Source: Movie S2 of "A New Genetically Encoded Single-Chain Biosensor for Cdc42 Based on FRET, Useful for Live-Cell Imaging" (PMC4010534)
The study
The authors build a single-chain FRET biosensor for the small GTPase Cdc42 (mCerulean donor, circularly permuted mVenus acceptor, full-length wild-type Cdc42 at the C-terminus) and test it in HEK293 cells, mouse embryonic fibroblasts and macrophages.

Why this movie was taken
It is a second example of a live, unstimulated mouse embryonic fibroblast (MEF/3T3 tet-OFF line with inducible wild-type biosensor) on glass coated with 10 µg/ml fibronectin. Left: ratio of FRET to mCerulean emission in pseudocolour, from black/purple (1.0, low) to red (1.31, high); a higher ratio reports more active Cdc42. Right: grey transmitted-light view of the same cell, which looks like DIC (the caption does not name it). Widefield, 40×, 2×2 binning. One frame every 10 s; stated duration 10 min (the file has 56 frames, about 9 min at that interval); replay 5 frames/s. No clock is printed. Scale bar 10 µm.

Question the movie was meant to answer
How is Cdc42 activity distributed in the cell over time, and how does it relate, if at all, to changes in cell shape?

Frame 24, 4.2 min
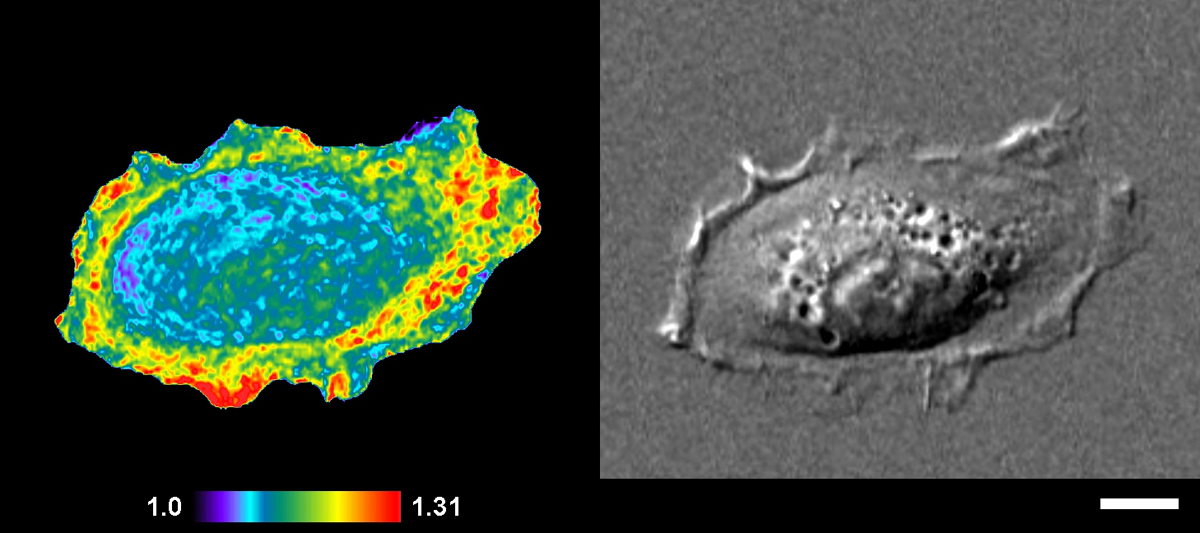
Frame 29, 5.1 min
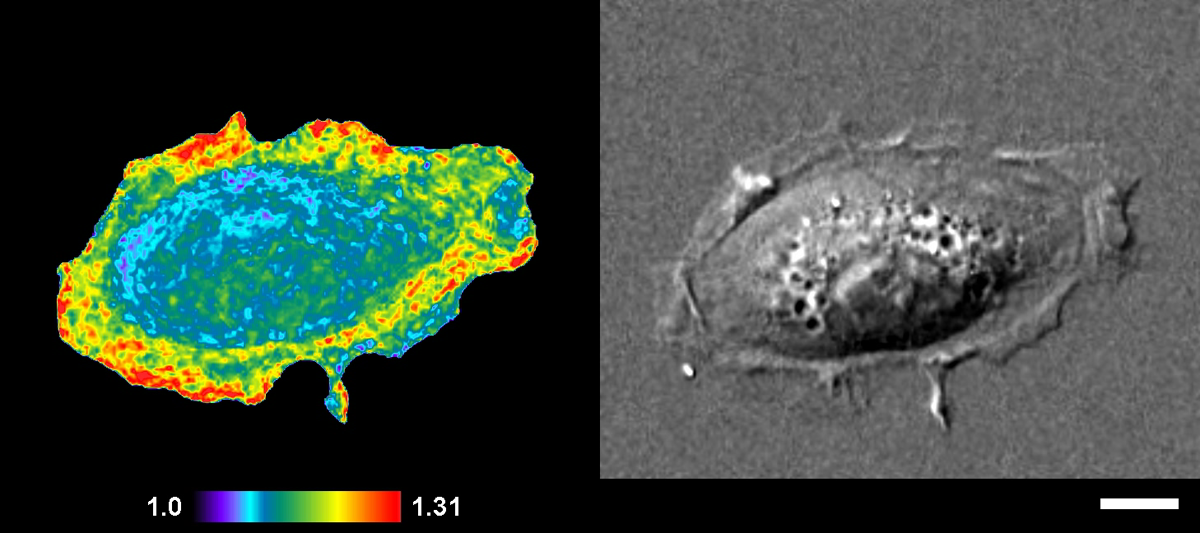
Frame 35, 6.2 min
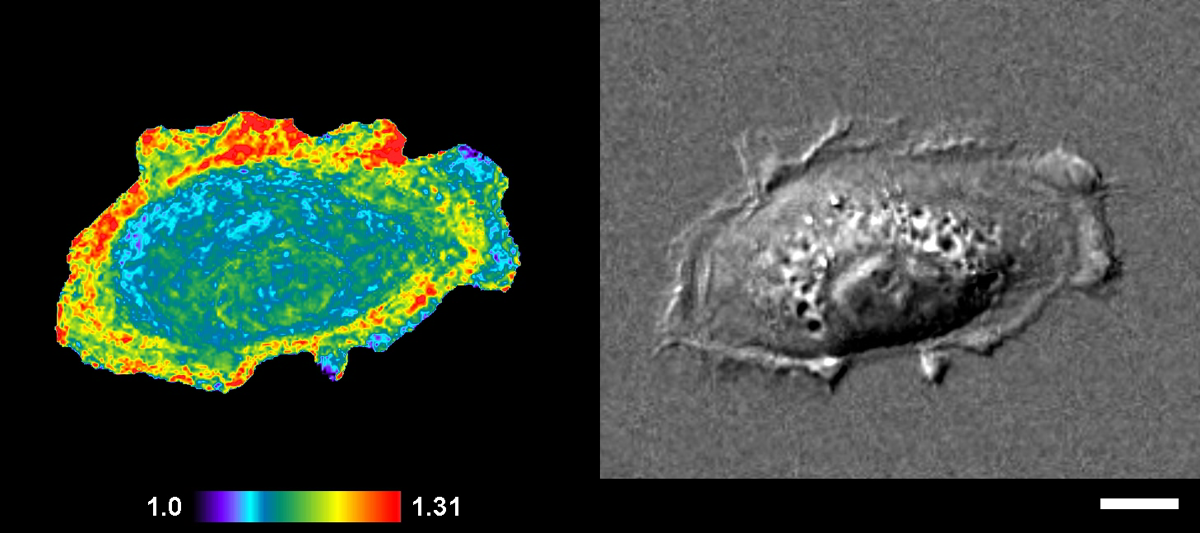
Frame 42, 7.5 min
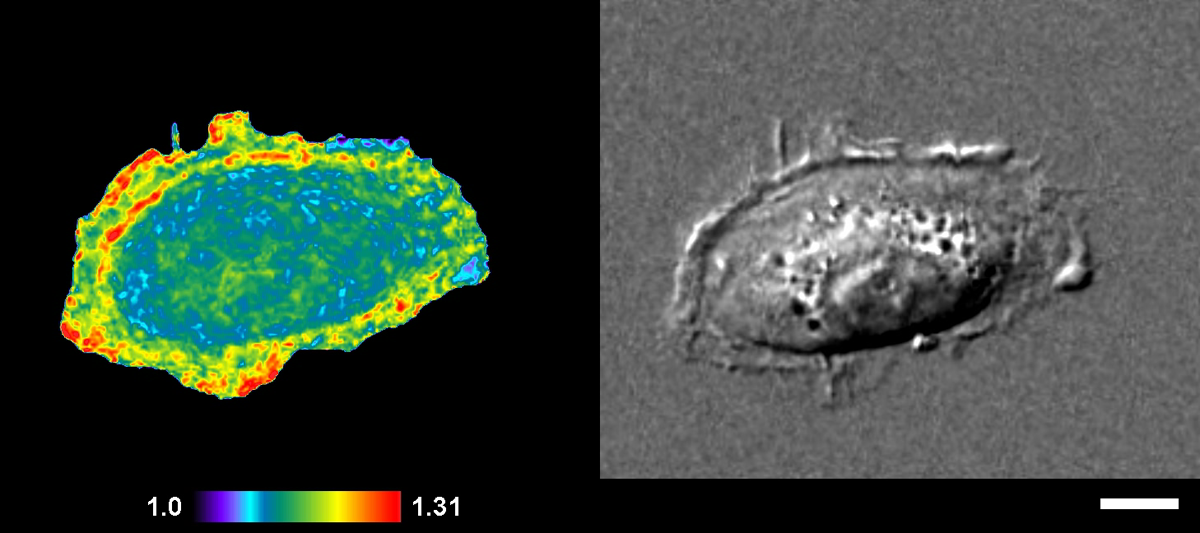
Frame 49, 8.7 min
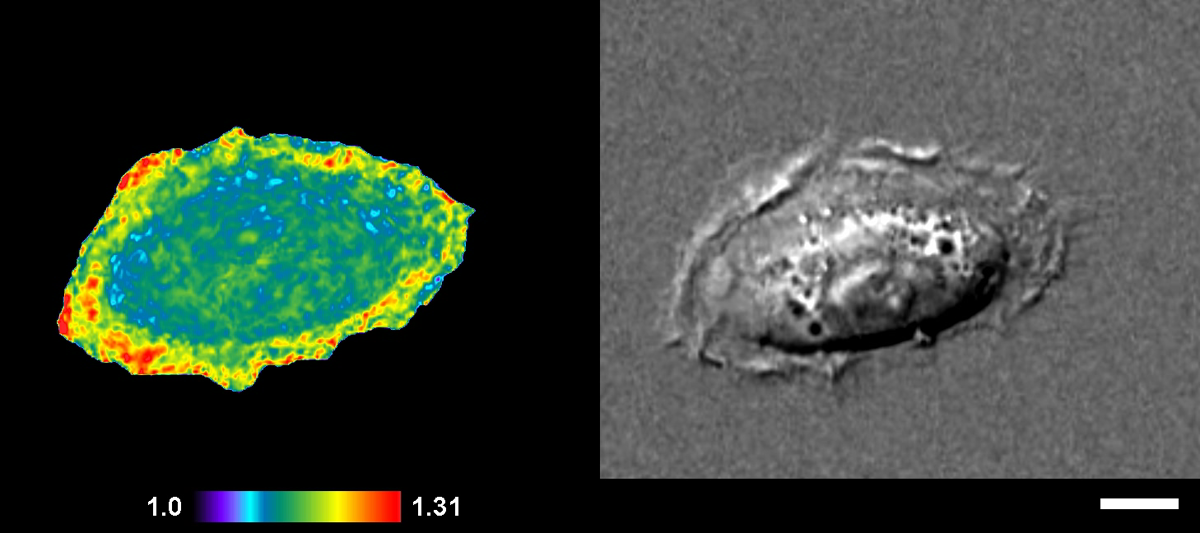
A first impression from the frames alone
Two active Cdc42 zones approach the opposite end from both sides, and the whole margin then goes quiet. Seen: the first active zone travels from the lobe along the lower margin and reaches the opposite end by about 5 min. A second zone appears on the upper flank near the lobe at 4.4-4.7 min, strengthens farther from the lobe by 5.6-6.2 min, and lies at the opposite end by 6.5-7.1 min. Strong patches then become scarce all round the cell at about 8.0-8.5 min, before several new ones appear. The notes treat this as one zone rounding the end. Inference: two counter-propagating excitable waves could have met, cancelled and left a shared refractory period. Known: collision with mutual extinction is a hallmark of excitable media. The alternative is one wave plus independent re-spreading of the upper flank.

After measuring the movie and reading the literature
Two Cdc42 edge zones travel the same way
In this one fibroblast the two named zones of active Cdc42, on the lower and upper margins, move round the cell in the same direction and do not meet head-on, and the later quiet spell, like an earlier one, comes while the cell edge as a whole is pulling in.

What came out against me first. My first reading, that all zones in this cell turn one way, is too wide: top activity in frames 1-22 and weak bottom-left patches in frames 39-52 drift the other way. And the tie between quiet margins and whole-cell retraction holds in S2 and S3 but not in S1. Cause is untested throughout.

The claim was that two zones of active Cdc42 approach the far end of a fibroblast from both sides, cancel, and leave the margin quiet. I decoded the colour bar to ratios and made the perimeter-by-time map the first reader asked for.

The lower zone is real. It leaves the lobe, runs along the bottom at about 10 um/min with a stall, rounds the left end at frames 28-36 and brightens again on the upper-left flank.

The upper zone is real too, but it does not approach the far end. It appears at frames 24-28 as two patches, the right one slightly first, which briefly looks like leftward spread. Both of the 2 patches then drift right, back toward the lobe, at about 6 um/min. So in the claimed window the bottom, left-end and upper activity all move clockwise in the image. The test detects the visible lower zone and reverses on a mirrored copy. A second, Fourier test agrees for the upper flank but was too weak to detect the lower zone. The proposed single encounter is not there: the lower zone fills the gap while the upper patch retreats.

The quiet spell at frame 46 exists, but mean rim ratio had dipped equally at frame 25, before any encounter, and contrast never recovers afterwards. In this cell mean rim ratio follows mean edge speed by about 20 s (r=0.67, null limit 0.40), so whole-edge retraction is an adequate, correlational account here. Display scale and cell thickness may contribute.

The paper reports coupling of Cdc42 to edge motion (Figs 2-3), not perimeter travel or meetings. Nearest known work, PMC4669460, already describes laterally propagating Cdc42-linked protrusion; S2 adds only an example. Annihilation is known for dorsal ruffles (PMC4289068).

One lead survives elsewhere: in S3, 1 event, two edge zones converge and fade. Contact is not shown and folding could explain it. It is a reason to film more cells, not evidence of annihilation.

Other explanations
1) Counter-propagating excitable waves that meet, cancel and leave shared refractoriness (the finding): about 3%. For: the upper right patch lights one frame or so before the left, a brief apparent leftward spread; rim contrast does drop afterwards. Against: both upper patches then go the wrong way; the lower zone brightens after the end; equal earlier dip; contrast never recovers.

2) One wave plus independent re-spreading of the upper flank (the reader's alternative): essentially part of the best explanation; the addition is that the new patches drift clockwise.

3) Ratio artefact from thickness: thin spreading edges read high, ruffles, blebs and body low. About 25% as a partial cause of amplitude; cannot be excluded because raw channels and a dead sensor control on this movie are not available. Simultaneous, registered channels (Methods) argue against a motion fringe. It would not reverse travel direction, but would apply to shape rather than Cdc42.

4) Display, threshold, bleaching correction: body ratio climbs 1.08 to 1.137 while contrast falls; likely exaggerates the quiet spell. Clipping at the top of scale: at most about 11% of rim pixels.

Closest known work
NEAREST: PMC4669460 (opened, passages): FRET imaging of Rac1/Cdc42; response functions show laterally propagating protrusion, and randomly moving cells show wave-like lateral protrusion. Same: Cdc42-linked protrusion running along the edge. Differs: population response functions, not one perimeter track. Left as new in S2: only a worked example, no new phenomenon.

PMC4010534 (source, opened): same cell; edge-Cdc42 coupling only.

PMC3914813 (opened, passages): reviews and models protrusions travelling round the perimeter, citing lateral membrane waves and V-state edges; no Cdc42 imaging.

PMC4289068 (opened, passages): fibroblast circular dorsal ruffles; mutual annihilation, with a 79% figure given for pulse collisions on disc-shaped cells. Nearest to the S3 candidate; differs in being dorsal ruffles without a Cdc42 sensor.

PMC2573959 (opened, passages): edge change precedes Cdc42/Rac1 activity, by 6-8 min in HT1080 cells, unlike the 10-20 s here. 

PMC4766498 (opened, passages): Cdc42 remains active during retraction in REF52 cells, which speaks against a simple retraction-equals-quiet rule.

PMC7380942, PMC10297213: search abstracts only.

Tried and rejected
Polar and arc-length kymographs, cell and lab frame, four rim-depth ranges. Greedy ridge tracker lost the lower zone at frame 30 and snapped to stationary bottom activity; replaced by a track search allowing both directions, checked by eye. Fourier index with phase-randomised surrogates: upper flank significant (+0.86, outside +/-0.65) but it missed the visible lower control (0.51, p=0.11), left end (0.50, p=0.12) and whole rim (0.16, p=0.47), so it is underpowered. The frame-shuffle test detects the control and flips on the mirror, but ignores temporal autocorrelation, so its p values are optimistic. Upper-flank correlations at lag 5 or 8 in some windows peak at a positive shift, by aliasing between the two patches about 12 bins apart; lag 3 gives a negative (clockwise) sign in every set printed. The claim that all activity in S2 turns clockwise was dropped after a check. A general retraction explanation was dropped because S1 does not repeat it. First S3 decoding used wrong colour-bar pixels, redone. No frozen consecutive frames. Cannot be run: raw-channel thickness check, perturbation, more head-on events.

